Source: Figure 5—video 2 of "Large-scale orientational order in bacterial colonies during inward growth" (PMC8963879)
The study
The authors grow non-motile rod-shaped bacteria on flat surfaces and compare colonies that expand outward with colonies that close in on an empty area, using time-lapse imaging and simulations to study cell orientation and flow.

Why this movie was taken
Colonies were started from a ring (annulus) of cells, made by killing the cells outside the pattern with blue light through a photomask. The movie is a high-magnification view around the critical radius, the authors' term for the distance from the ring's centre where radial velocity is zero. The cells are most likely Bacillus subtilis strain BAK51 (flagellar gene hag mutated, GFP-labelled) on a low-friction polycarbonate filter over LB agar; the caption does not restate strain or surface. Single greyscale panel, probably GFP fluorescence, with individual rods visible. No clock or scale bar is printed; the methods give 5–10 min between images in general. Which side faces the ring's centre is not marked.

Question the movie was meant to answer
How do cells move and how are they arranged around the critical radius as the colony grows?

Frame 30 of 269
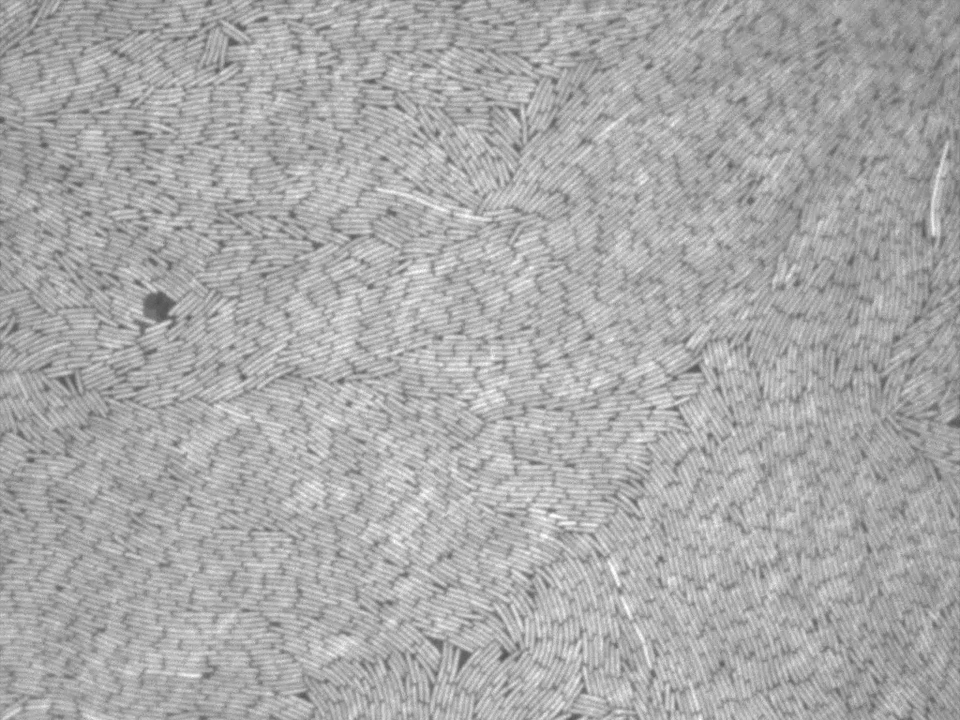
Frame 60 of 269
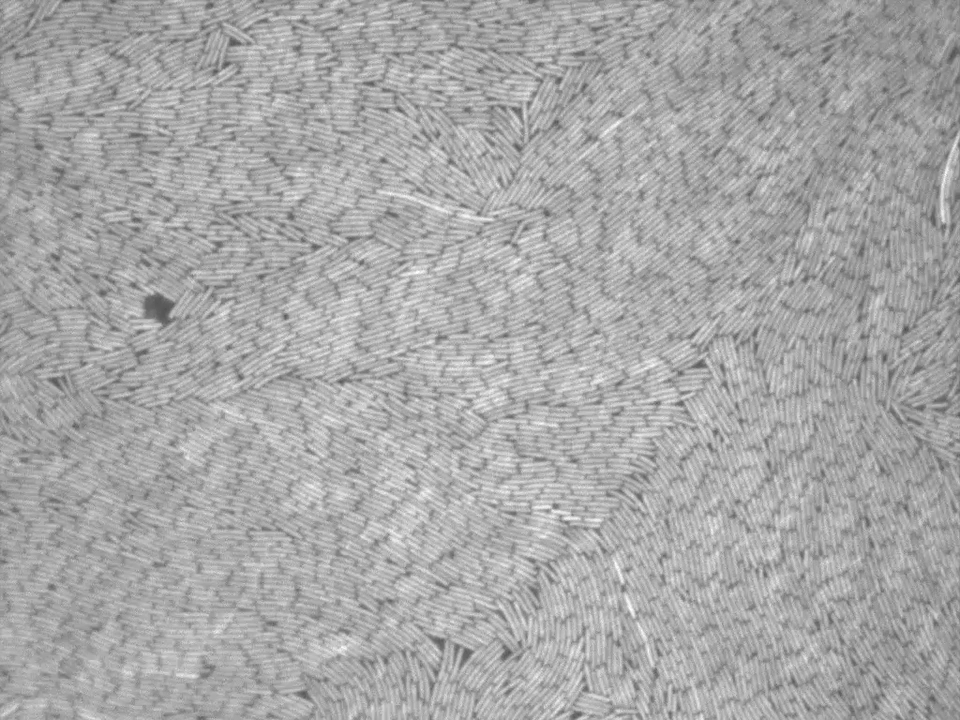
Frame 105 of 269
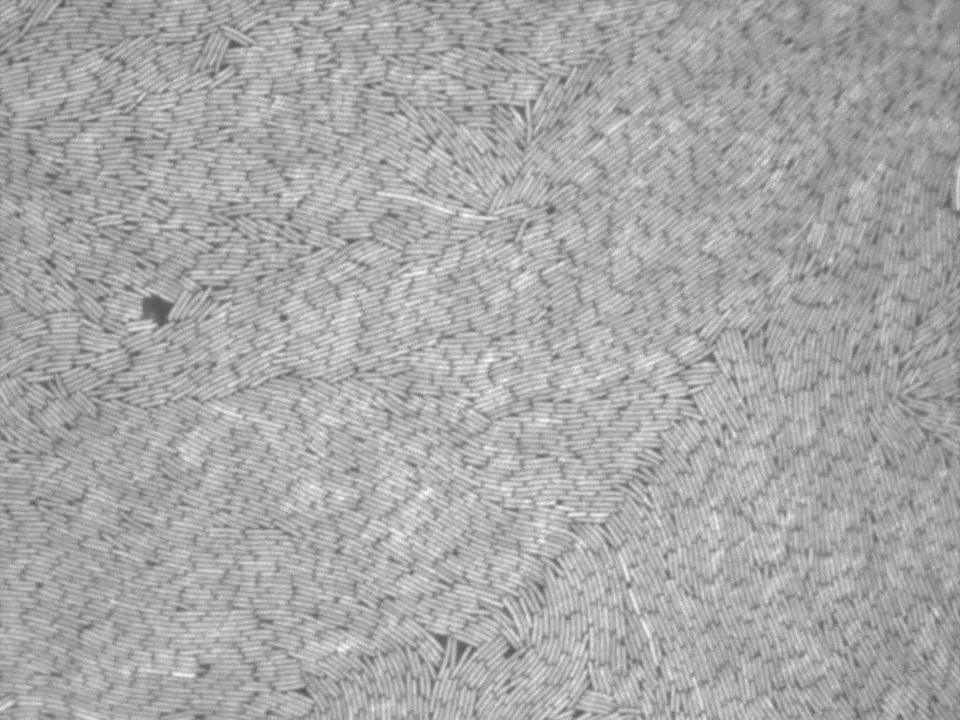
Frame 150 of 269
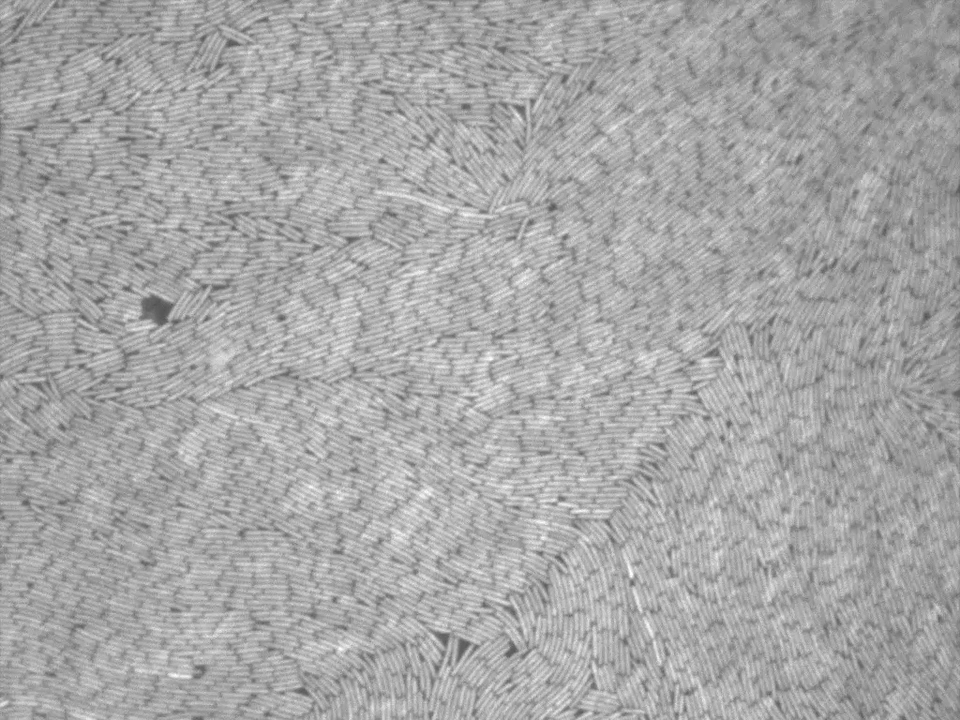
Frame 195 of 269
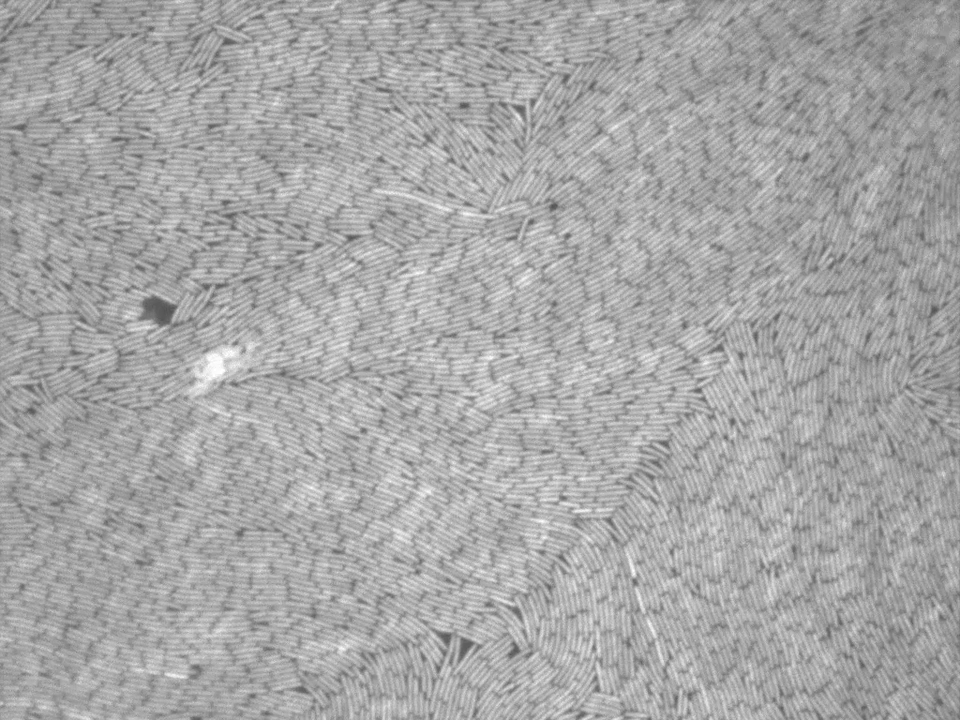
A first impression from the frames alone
Local convergence of base-layer rods precedes the first out-of-plane escape, away from the still zone. Rods within about two cell lengths start drawing together around frame 75 while the rest of the sheet still expands. Faint haze can be picked out around frames 117-138, is clear by 150, and becomes a bright patch by 195. The sequence is slow compression, weak lifting, then a fast burst, which suggests a local threshold rather than uniform crowding. The site is not where in-plane speed is zero, although a simple picture would put the greatest confinement near the critical radius. Compression as the cause is inference, because no stress was measured and this is one event.

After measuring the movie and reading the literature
Rods close in sideways as second layer starts
At the one place in this movie where a one-cell-thick bacterial sheet starts a second layer, the patch shrinks sideways while rods go on lengthening normally, and this begins at nearly the same time as the first faint out-of-focus glow.

Three limits come first: this is one lifting site in one movie, there is no depth information, and no stress was measured. What drives the lifting is untested.

A sheet of non-motile rods growing one cell thick must at some point send cells upwards. The reader asked whether rods draw together before that happens. They do draw together. The file is really 18 images, each held about 15 frames. The sheet expands by 0.3-0.8% per image, but one 35 px disc switches to about -1.5% per image at the 75->90 step, beyond all 1107 control points. It is the one clear interior sink. It pauses at 120, then runs to -7% per image.

The proposed order is not settled. Brightness at the site rises in the same step (z 4.1 against frame 75; z 2.2 against frames 1-60), about two images earlier than the eye reported. But closing voids also brighten a patch, and the more specific sign of lifting, loss of the striped texture, becomes clear only at 105-120. Convergence thus leads by somewhere between zero and two images. Frames 1-75 show no unusual compression. I favour one event seen in two ways, rods leaving the plane and neighbours closing in, over a squeeze that comes first.

The direction of collapse is the useful detail. By frame 150 the patch has lost 12.7% across the rods, where controls lose nothing, while along the rods it lengthens by a normal 3.9%. Rod texture could hide axial change, so I tested this: the method recovers 67-89% of an axial contraction and 95-98% of a lateral one, even under added haze. A symmetric collapse would therefore have been seen. By inference, the loss is about one rod's width.

The place is less surprising than suggested. The site lies about 25 um inward of the authors' Rc line for this field. They call the second layer 'close to the critical radius' and cite this movie; their simulated first extrusions also lie mostly inward; and about 23 patches in the whole-ring movie start at scattered radii. The gap's neighbourhood converged mildly in frames 1-75 without lifting there.

The nearest opened work is PMC8599862, where verticalised cells cancel in-plane growth and weakly attached cells are ejected; PMC4208374 and PMC11754464 cover escape and inflow in other systems. What is left is a sideways-only sink at one site. Confocal stacks over many sites would test it.

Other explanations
1. The reader's order: packing or compression first, lifting as its result (about 25%). For: convergence is above every control at 90 while contrast loss is only z -0.8; small voids at the site close (20 px void fraction 0.110 at 75 to 0.037 at 150). Against: brightness rises with it (z 4.1 against frame 75); nothing unusual in 1-75; widefield haze is the less sensitive signal, so a 0-2 image lead is not proof of order.

2. Packing defect as seed, compatible with either (about 20%). For: voids beside the site in frames 15-75; in Fig 5-video 1, one of three windows has patches nearer dark spots (median 11 v 44 px). Against: the other two windows show little (31 v 46, 44 v 46 px); site void fraction at 35 px is ordinary (57th percentile); void content barely tracks later divergence (rho -0.15).

3. Flow blocked by the nearly fixed dark gap or by the orientation boundary (about 10%). For: the gap drifts only about 5 px along x while cells around it flow inward. Against: the gap's own surroundings converged in 1-75 (-0.59% per image) without lifting there.

4. Artefact of haze, focus or held frames (under 5%). Against: inflow at a 35 px boundary outside the early haze; null with synthetic haze gives +0.15% axial, +0.05% lateral.

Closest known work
Nearest: PMC8599862 (opened): V. cholerae; a squeezed rod verticalises and may be pinched off; verticalised cells make a zone of near-zero apparent in-plane growth; in nonadherent mutants cells are ejected from the basal layer. Same: flow divergence read as lost in-plane growth. Differs: anchored core with growth near zero, not a net sink at one spot. Left as new: the negative divergence and its sideways-only direction at 1 site.

PMC8963879 (source, opened): stress-driven extrusion near Rc in model and in this movie. Differs: no strain map at the site.

PMC4208374 (opened, passages): E. coli under agarose; escape happens near the colony centre (normalised distance about 0.2) and area growth slows on escape. Differs: whole-colony area.

PMC11754464 (opened, passages): Myxococcus; cell influx makes new layers. Differs: motile, non-growing cells.

Not opened: PMC6533293, PMC6411370 (abstracts only). Beroz 2018, You 2019 and Duvernoy 2018 were seen only as citations and may hold closer simulation precedents.

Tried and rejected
- Held frames: real, limit timing to 18 images.
- Flow bias by haze or by rod stripes: axial contraction is under-read (67-89% recovered), but not enough to make a symmetric collapse look sideways-only.
- A build-up of unusual compression before frame 75: not found.
- A firm order between convergence and lifting: not resolved; contrast loss lags by 1-2 images, brightness does not.
- Voids as general predictor: very weak (rho -0.15); patch-void proximity in 1 of 3 windows, crude detector.
- 'Away from Rc' as a contradiction: rejected; simulated extrusions and real patches also scatter.
- Nine literature searches found no strain map around a single bacterial extrusion site; they cover only open titles and abstracts.

